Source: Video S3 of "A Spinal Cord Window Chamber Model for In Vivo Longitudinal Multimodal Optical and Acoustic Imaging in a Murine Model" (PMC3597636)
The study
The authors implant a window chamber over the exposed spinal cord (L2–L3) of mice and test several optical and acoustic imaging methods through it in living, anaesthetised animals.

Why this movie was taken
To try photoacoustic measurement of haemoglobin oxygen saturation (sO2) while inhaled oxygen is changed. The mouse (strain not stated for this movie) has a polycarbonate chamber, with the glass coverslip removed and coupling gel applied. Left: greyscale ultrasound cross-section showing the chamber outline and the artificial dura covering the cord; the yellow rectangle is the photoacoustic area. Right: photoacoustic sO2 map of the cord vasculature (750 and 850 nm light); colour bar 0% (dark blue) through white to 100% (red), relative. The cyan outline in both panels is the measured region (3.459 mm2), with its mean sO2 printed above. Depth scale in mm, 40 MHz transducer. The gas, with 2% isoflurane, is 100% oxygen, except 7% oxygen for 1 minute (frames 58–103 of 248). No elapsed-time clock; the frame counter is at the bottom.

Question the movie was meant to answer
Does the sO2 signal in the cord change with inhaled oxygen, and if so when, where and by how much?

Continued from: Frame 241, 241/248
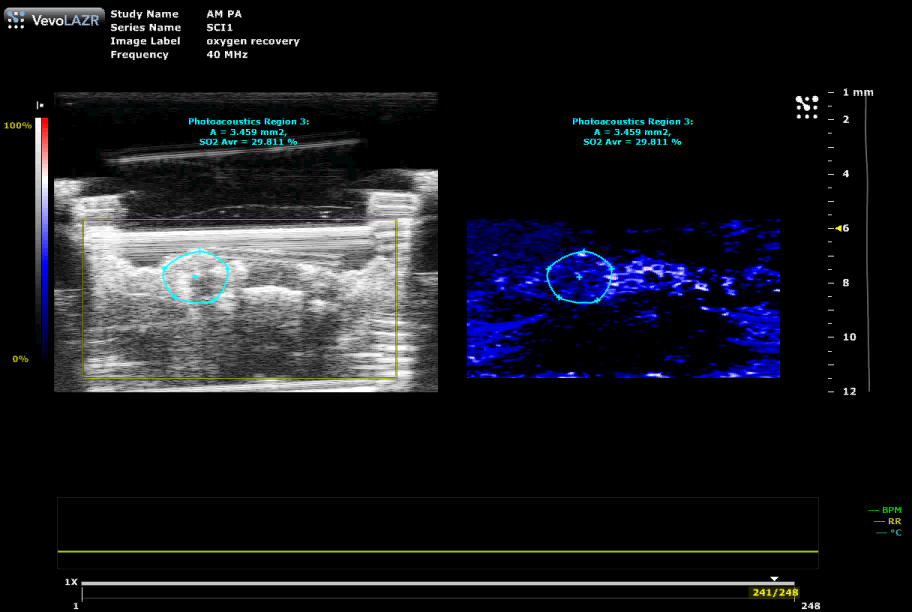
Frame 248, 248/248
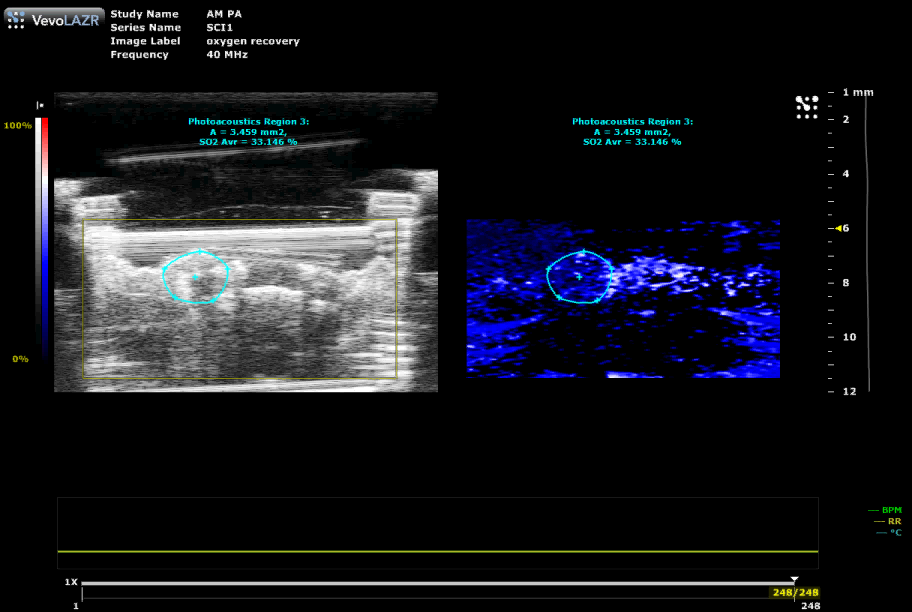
The cord holds its recovery to the end, about 189 s after 100% oxygen returned. The regional mean climbs unevenly from 29.8% to 33.1% over roughly 9 s, so the dip in my last note did not persist. One more breath-like displacement of about a fifth of a millimetre reverses within a frame, and the tissue ends where it began, so a lasting displacement does not explain the rise, which is still no larger than baseline fluctuation.

The neighbouring vessel cluster becomes more saturated and more evenly so, especially next to the measured region, while the dorsal spot ends about as it began and lateral tissue changes little. A small gain in flow or arterial blood volume is possible, but measurement variation is not excluded.

Overall, the cord's measured sO2 does follow inhaled oxygen, with a lag: it leaves the baseline band about 35 s into hypoxia, reaches 19.4% about 37 s after the gas is restored, and recovers gradually to a fluctuating level mostly in the band's lower half. Rats recovered over about 80 s after a longer 5% oxygen challenge measured with the same two wavelengths (PMC5232166), so a slow return is not unusual. One animal and one challenge, on a relative scale, cannot separate reduced arterial loading from altered flow or extraction.

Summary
Arterial blood delivers oxygen to the cord's neurons and glia, and veins carry away what is not extracted. Measured sO2 therefore reflects arterial loading, flow and consumption together, averaged over mixed vessels and weak-signal pixels. On 100% oxygen (frames 1–57, about 74 s at 1.3 s per frame) the measured region's mean fluctuates between about 30% and 43%, averaging 35%. During 7% oxygen (frames 58–103) it first stays near 33%, then leaves this band about 35 s in, probably as red cells leave the lungs incompletely loaded. It continues falling after 100% oxygen returns, reaching 19.9% at frame 121 and its lowest value, 19.4%, at frame 131, about 37 s after the switch. A jump to 29.5% between them is shared with bloodless areas and is probably a measurement swing. Recovery is gradual: the mean re-enters the band near frame 154, holds near 31–32% to frame 199, and averages 33% over frames 211–248, with brief peaks of 38.6% (frame 204) and 41.4% (frame 221). The neighbouring vessel cluster falls by more than half and recovers in parallel, while deep lateral signal does not follow the gas. Single-frame tissue displacements, probably breaths, recur twelve times without moving the mean consistently.

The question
Partly answered. The sO2 signal falls and recovers with inhaled oxygen, after a lag. From a baseline average of 35%, the mean drops about 12 points, or a third, averaged over the trough (frames 114–137), and nearly 16 points at its lowest. The sustained departure starts around frame 76 in the vessel cluster and frame 85 in the measured region. The change is clearest in the cluster, which overlies a profile that looks like cord in the ultrasound, and is weaker in the measured region and the superficial tissue on its other side. Baseline swings of up to 12 points obscure onset and completeness of recovery. One animal, one challenge and a relative scale leave absolute sO2 and the cause, loading, flow or extraction, unresolved.

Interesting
First, the vessel cluster departs from baseline about 10 s before the measured region, falls further and regains about three quarters of its loss by the end. It may hold more blood and less background, so its signal is steadier, or it may be the cord's own vessels. Confidence in the earlier onset is low. Co-registered power Doppler and repeated challenges with pulse oximetry and airway oxygen would test this.

Second, the signal swings at rest, but without a regular rhythm. The swings are shared with lateral tissue and with the artificial dura, which holds no blood, so measurement variation is more likely than vasomotion, and breathing displacement explains little. Laser-energy correction and a blood phantom would separate them.

Third, the dorsal spot does not follow the mean consistently: it dims only by about a fifth in the trough, is weakest near frame 154 as the mean recovers, and is strong at the frame 221 peak. It could be a small dorsal vessel or a non-blood absorber; confidence is low. Multiwavelength spectra and three-dimensional scans, matched to microscopy through the window, would identify it.

